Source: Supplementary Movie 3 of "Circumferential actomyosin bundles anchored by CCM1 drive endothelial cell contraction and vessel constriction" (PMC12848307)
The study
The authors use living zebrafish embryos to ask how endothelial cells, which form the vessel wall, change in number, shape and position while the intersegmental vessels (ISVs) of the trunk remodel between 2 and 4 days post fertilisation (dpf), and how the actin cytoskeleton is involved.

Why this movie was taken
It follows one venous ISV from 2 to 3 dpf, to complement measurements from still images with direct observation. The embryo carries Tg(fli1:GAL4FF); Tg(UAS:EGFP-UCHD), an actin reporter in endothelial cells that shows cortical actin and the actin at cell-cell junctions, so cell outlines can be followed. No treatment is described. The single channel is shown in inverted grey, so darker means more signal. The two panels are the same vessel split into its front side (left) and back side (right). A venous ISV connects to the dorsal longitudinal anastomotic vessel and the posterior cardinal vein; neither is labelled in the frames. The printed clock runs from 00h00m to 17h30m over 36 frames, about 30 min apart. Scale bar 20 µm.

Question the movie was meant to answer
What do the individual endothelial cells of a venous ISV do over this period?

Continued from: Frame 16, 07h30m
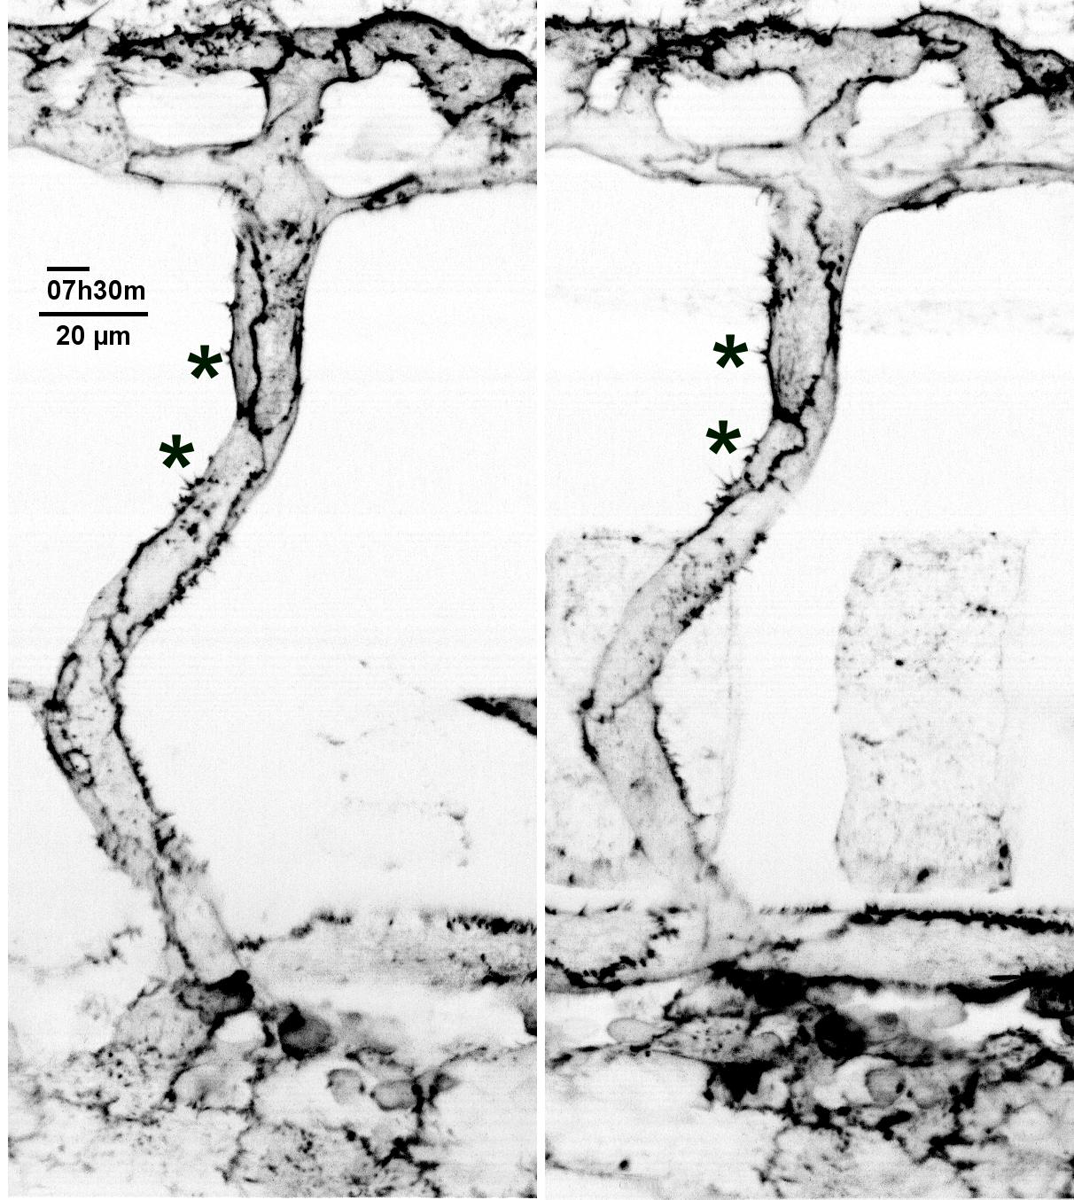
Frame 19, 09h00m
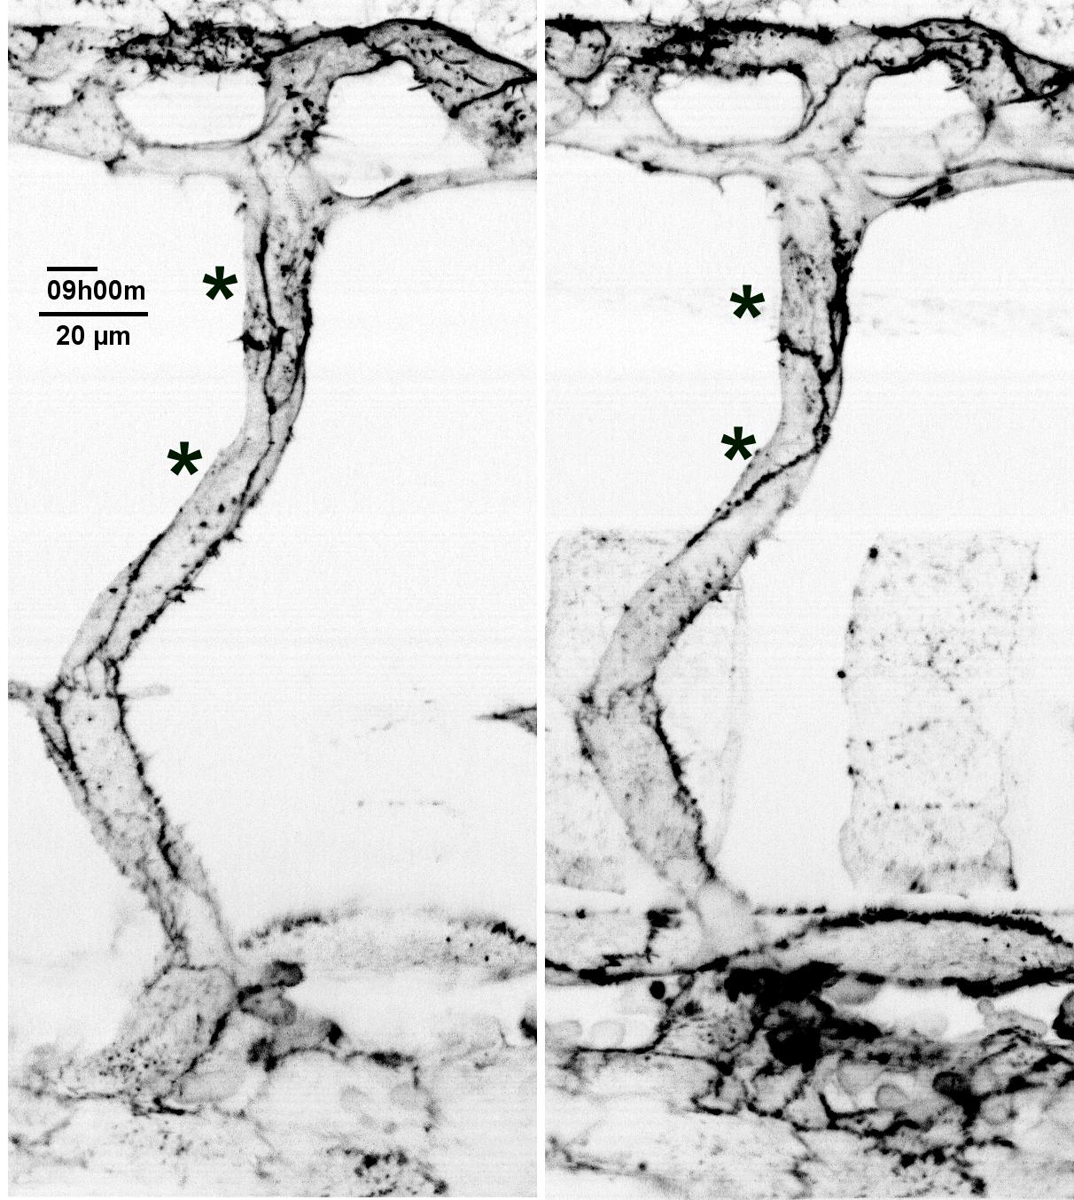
The two daughter cells are respreading within the wall, and the ventral one is taking over wall from its sister. By 08h00m the ventral daughter's short, angular lower outline on the back wall is replaced by a long oblique junction past the bend. The border between the daughters moves dorsally on both faces: by 09h00m it crosses the back wall as a jagged line about 9 µm further up, and on the front it crosses the narrow strip of wall beside the neighbour about 13 µm further up. Movement on both sides makes simple rotation unlikely. Protrusion along the tube axis with junction remodelling fits this, with the dorsal daughter's rear withdrawing as its sister spreads.

On the front wall, the neighbour no longer spans the whole face as it did during mitosis; it lies between lengthwise junctions with its ventral end still near the bend, and coarse actin puncta appear across its dorsal part. The spikes on the daughters' flanks thin out as they settle, and the tube stays about 12 µm wide and continuous.

Below the myoseptum, the small junctional loops disappear by 08h30m and longer borders dominate. The myoseptal process nearly withdraws from view and then reappears, so its retraction is not steady.

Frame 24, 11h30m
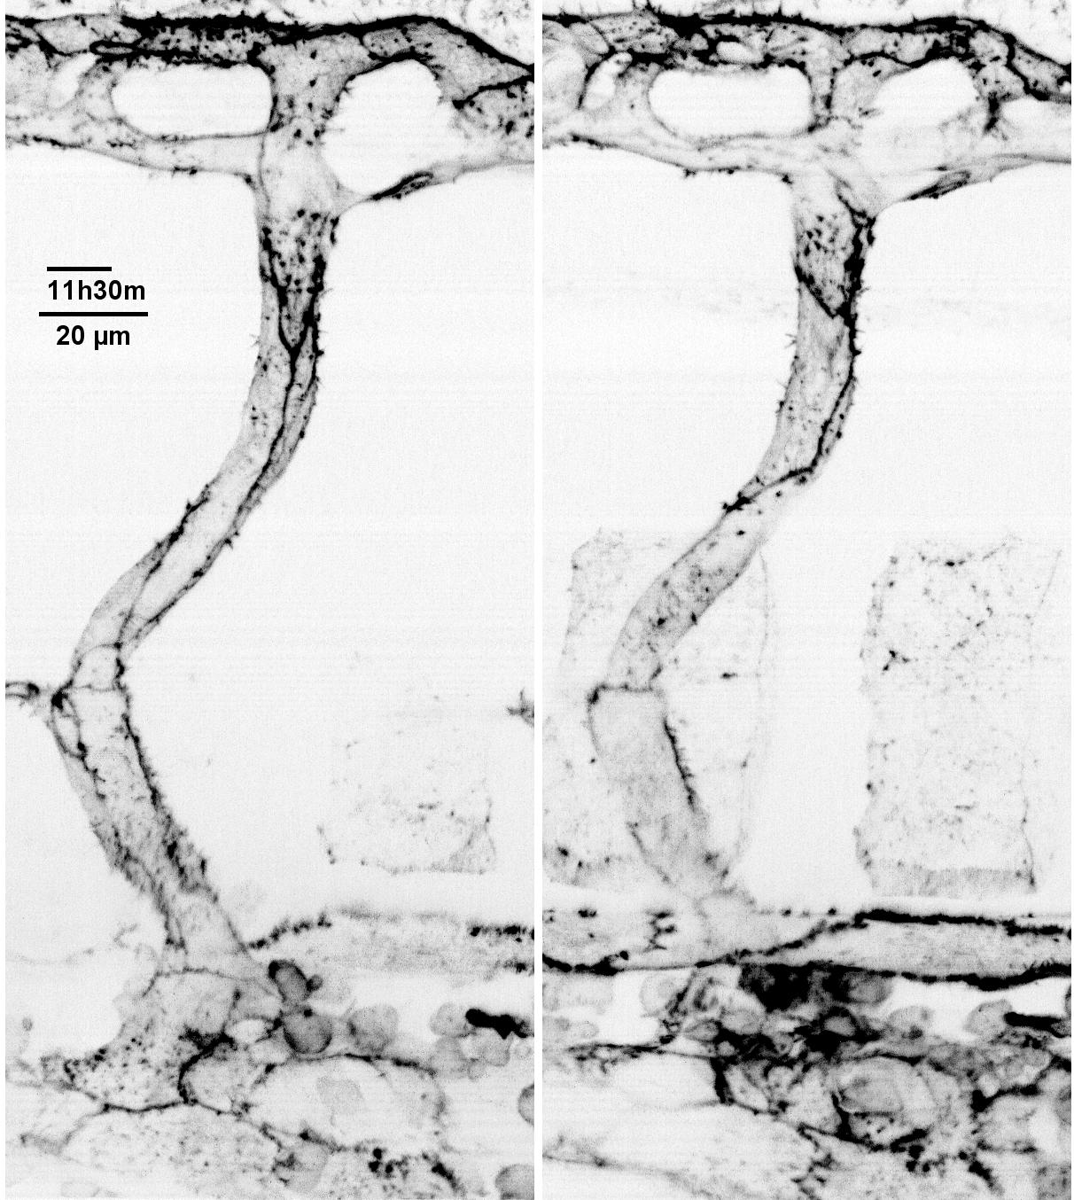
The daughter pair is now shifting dorsally, as if both cells are migrating up the tube rather than only respreading. Their shared back-wall border loses its jagged shape, becomes a smooth oblique line and lies about 8 µm further dorsal by 11h30m. On the front, the same border, crossing a narrow strip of wall, rises about 12 µm, so the dorsal daughter is losing its front face. Beside it, the neighbour that covered the front during mitosis tapers into a ventral-pointing wedge by 10h00m, and its tip then withdraws roughly 8 µm dorsally. Three cells in this stretch are therefore moving the same way, and the ventral daughter fills the wall they leave. Actin puncta are dense in both the dorsal daughter and the neighbour, though no clear leading edge is visible. In other zebrafish work, venous flow promotes upstream endothelial migration in venous ISVs, displacing the original cells into the dorsal longitudinal vessel (PMC6294260). Dorsal movement would fit that; flow is not visible here.

At the myoseptum, the irregular back-wall contact straightens by 10h00m into a crosswise border that persists, so one cell spans most of the back face below it. The tube stays continuous, with no new division evident.

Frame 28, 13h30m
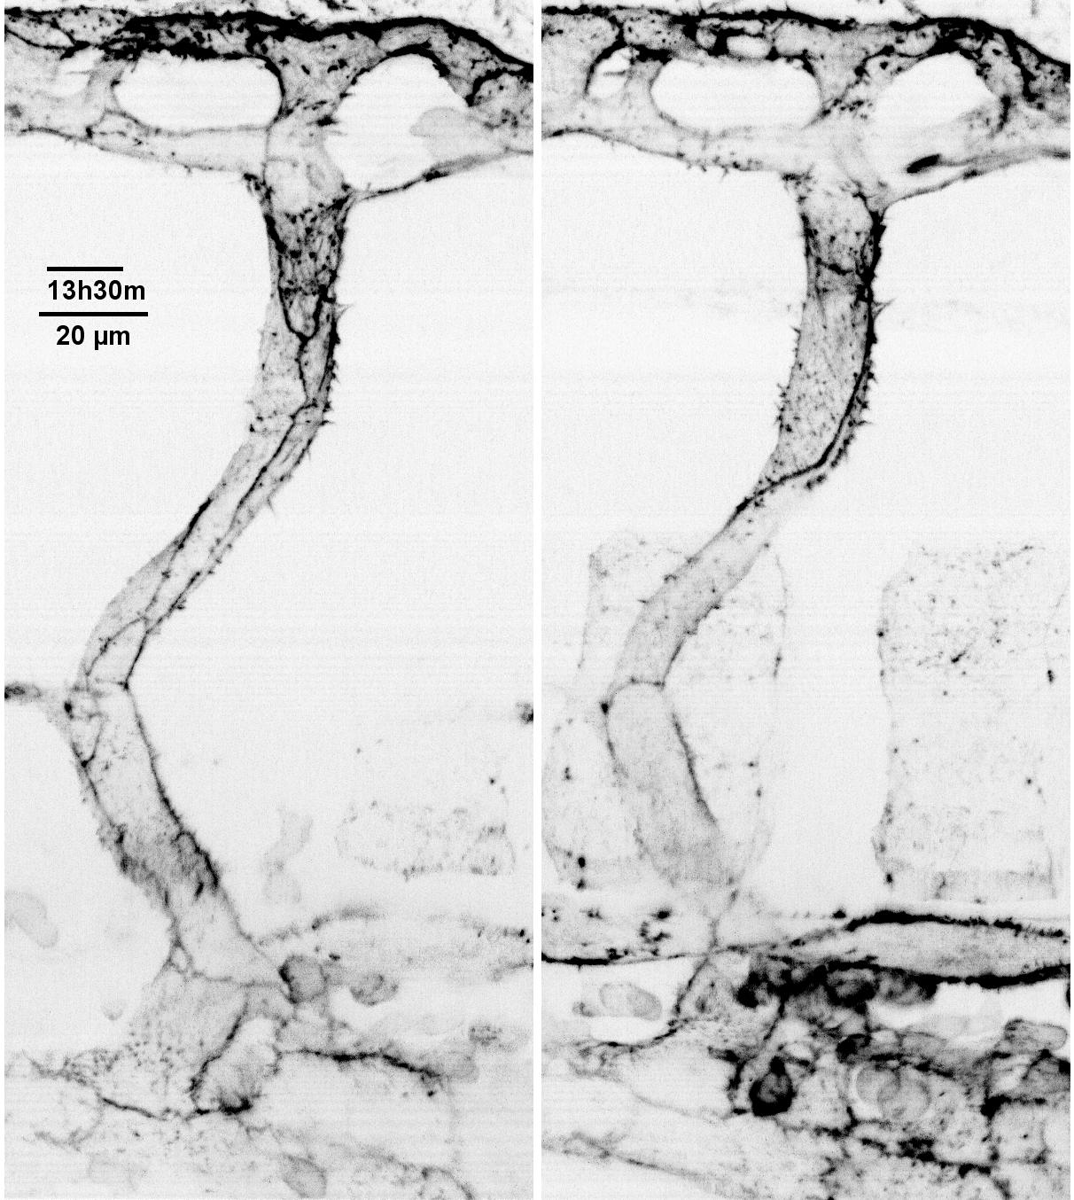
The dorsal daughter keeps moving toward the dorsal vessel, while the ventral daughter takes over wall behind it. On the back wall, their shared border stays a ventral-pointing V until 12h30m, then flattens by 13h00m into a crosswise line; over the whole interval it rises about 7 µm. The dorsal daughter's narrow front strip is reduced to the tube's edge by about 12h00m, so it now lies almost wholly on the back wall below the neck. Its dorsal limit is not outlined, so it may be shortening or passing into the dorsal vessel. Its rear is probably retracting as its sister pushes up, though the movie cannot show which leads.

On the front, the neighbour's punctate wedge holds its position, and the ventral daughter now lies against its flank. A broken line of actin crosses the ventral daughter's front face at the bend at 13h30m, but in one image only, so it need not be a new contact. The ventral daughter's oblique lower border barely moves, so it is elongating as well as shifting. This stretch widens from about 13 to 15 µm, which fits added cell coverage or higher internal pressure.

The crosswise myoseptal border persists, and a small junctional loop stays on the front wall beside it from about 12h00m. Near the ventral root, streaky actin thickens on the front wall. No new division is evident.

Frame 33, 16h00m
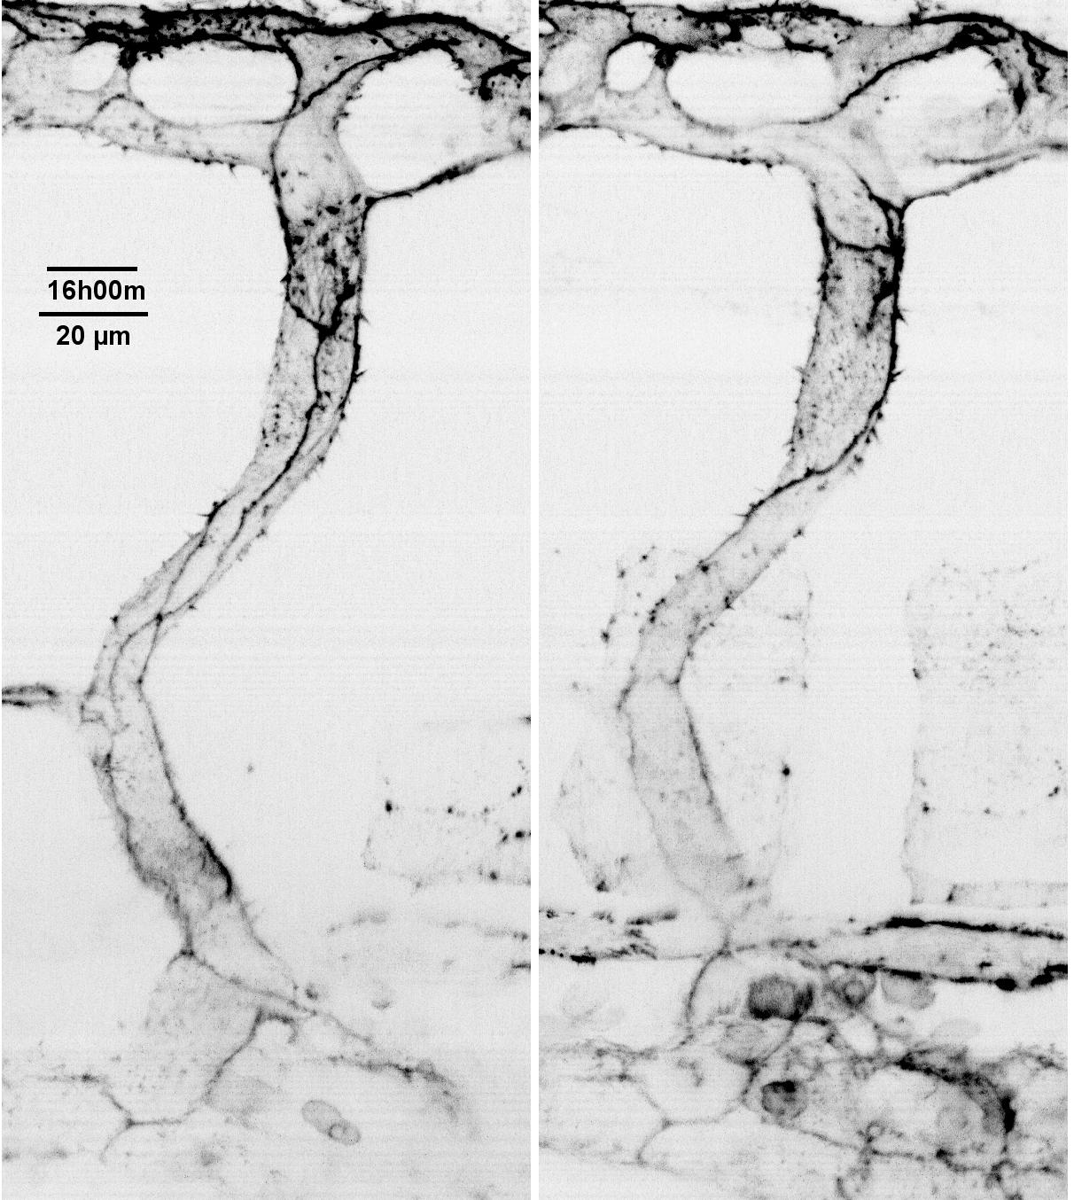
The shared border of the daughters keeps creeping toward the neck but slows, and its contacts become smoother. On the back wall, this crosswise border sharpens and rises about 4 µm, mostly before 15h00m, then barely moves. The dorsal daughter's back face above it loses most of its coarse puncta and looks smooth. Actin puncta below the border match the neighbour's wedge on the front in shape and position, so they are the front wall showing through rather than part of the daughters.

On the front, the neighbour's wedge becomes blunt by 14h00m and again around 15h30m to 16h00m, while its tip shifts by only a few micrometres. Its coarse puncta become more spread among fine lengthwise streaks. The flank spikes become sparser, which fits reduced protrusion, although the reporter also dims elsewhere.

The broken line at the bend is gone by 14h00m and lengthwise borders run through, so the ventral daughter keeps an open front face there. Its lower back-wall border and the myoseptal border stay put. Near the ventral root, a band of fine oblique and crosswise actin streaks persists on the front wall, probably bundles running partly around the tube, and ends near a dark, curved border. The tube stays continuous, and I see no new division.

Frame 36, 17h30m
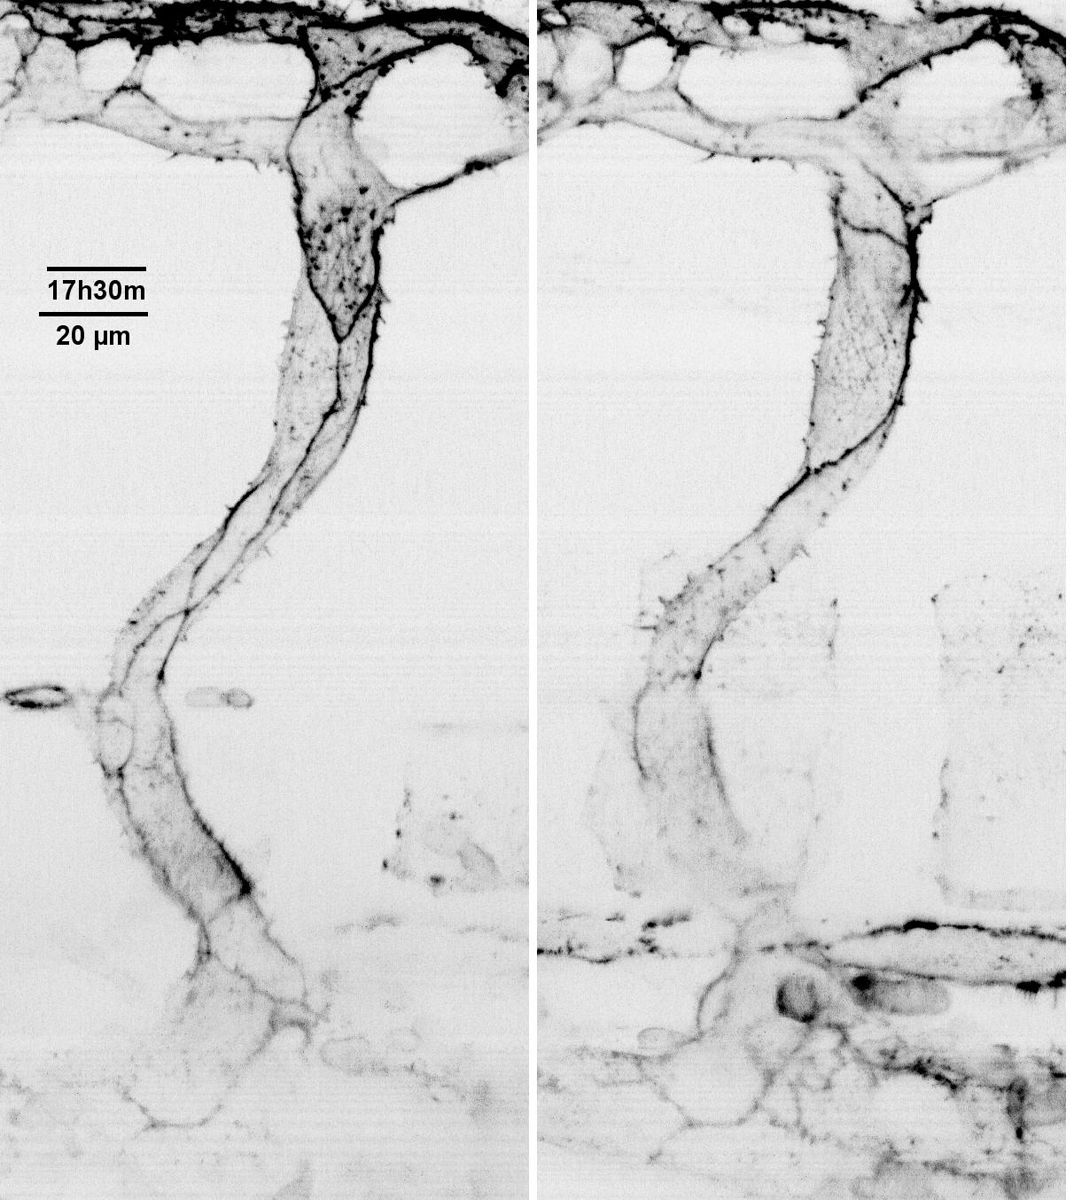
The dorsal stretch is settling, and the ventral daughter now covers nearly all of its back wall. The border between the daughters creeps up by another 3 µm or so and ends about 10 µm below the corner with the dorsal vessel, where the dorsal daughter had held about 40 µm of back wall at 07h30m. The dorsal daughter has therefore been largely displaced from this stretch, probably into the dorsal vessel, although its dorsal end cannot be traced. Below the border the back face shows a fine actin mesh continuous down to the oblique border at the bend, and the front wedge no longer shows through it.

On the front, the neighbour keeps its coarse puncta and becomes a clean, straight-sided wedge by 16h30m without net tip movement, which fits tension along its junctions. The tube here is about 17 µm wide.

At the myoseptum, the crosswise back-wall border dims with the rest of the reporter but is still present at 17h30m, so it remains a stable contact. The small junctional loop on the front beside it also persists and is more open. The dense actin streaks at the ventral root remain. The tube stays continuous, with no new division evident.

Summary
A venous ISV is a tube of a few thin endothelial cells whose junctions are continually remodelled while the wall stays continuous. EGFP-UCHD shows these junctions and the cortical actin. From 00h00m to 03h30m, neighbours re-divided the circumference and folded borders straightened. At 04h30m a ventral cell condensed and the tube narrowed to about 10 µm, recovering by 05h00m; mitosis is likely but daughters were not resolved. By 07h00m a dorsal cell condensed its actin at the bend, and by 07h30m two cells lay end to end, most likely its daughters. Their shared back-wall border then moved dorsally about 32 µm in ten hours, fastest in the first six. The dorsal daughter lost its front face by about 12h00m and most of its back face by 17h30m, while its sister took over the wall. A neighbouring cell, not a daughter, formed the punctate wedge on the front below the neck. The dorsal stretch widened from about 11 to 15 µm by 05h00m, was about 12 µm after the division, and reached about 17 µm. Flow was never visible, so its role is inferred from other work.

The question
Individual endothelial cells of this venous ISV slide along the tube, change shape, exchange neighbours and divide within the wall, while the tube remains continuous. The movie answers partly. Division is best supported, by the condensation at 07h00m and the paired cells at 07h30m. Dorsal displacement is well supported: the daughters' border rose on both faces, and the neighbour's wedge also withdrew, while the dorsal vessel itself hardly shifted along that axis. The dorsal daughter was probably leaving the ISV for the dorsal vessel, though its dorsal end could not be traced. This fits earlier zebrafish work in which cells of venous ISVs migrate against flow into the dorsal longitudinal vessel (PMC6294260). Ventral behaviour is less clear: the 04h30m event lacks resolved daughters, although the back-wall border at the myoseptum stayed put from 10h00m to the end. Without nuclei, half-hourly images cannot give a secure cell count, and one vessel cannot show what is typical.

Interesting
First, the ventral daughter ends with a fine actin mesh, while the neighbour facing it keeps coarse puncta and the dorsal daughter loses its own puncta as it nears the neck. This could mark different migratory states or local forces. The difference is clear, its meaning uncertain. Mosaic labelling with adhesion and Arp2/3 markers, plus flow reduction, would test it.

Second, the tube narrowed locally at 07h00m and recovered afterwards, with a similar episode at 04h30m. Mitotic rounding may transiently constrict the lumen while neighbours keep the wall sealed; in zebrafish, lumen shrinkage depends on whether the tube is made of one cell or several around its circumference (PMC4610218). I am confident for 07h00m, moderately so for 04h30m. Imaging every minute or two with nuclear, junction and blood-flow markers would test it.

Third, a small closed junctional loop sits near the myoseptum from about 12h00m to the end, about 6 by 12 µm at 17h30m, after earlier loops there had come and gone. It could enclose a small exposed cell face, a shrinking cell, or a gap where one cell's edges meet. My confidence in any of these is low. Mosaic membrane labelling with VE-cadherin and ZO-1 would separate them.

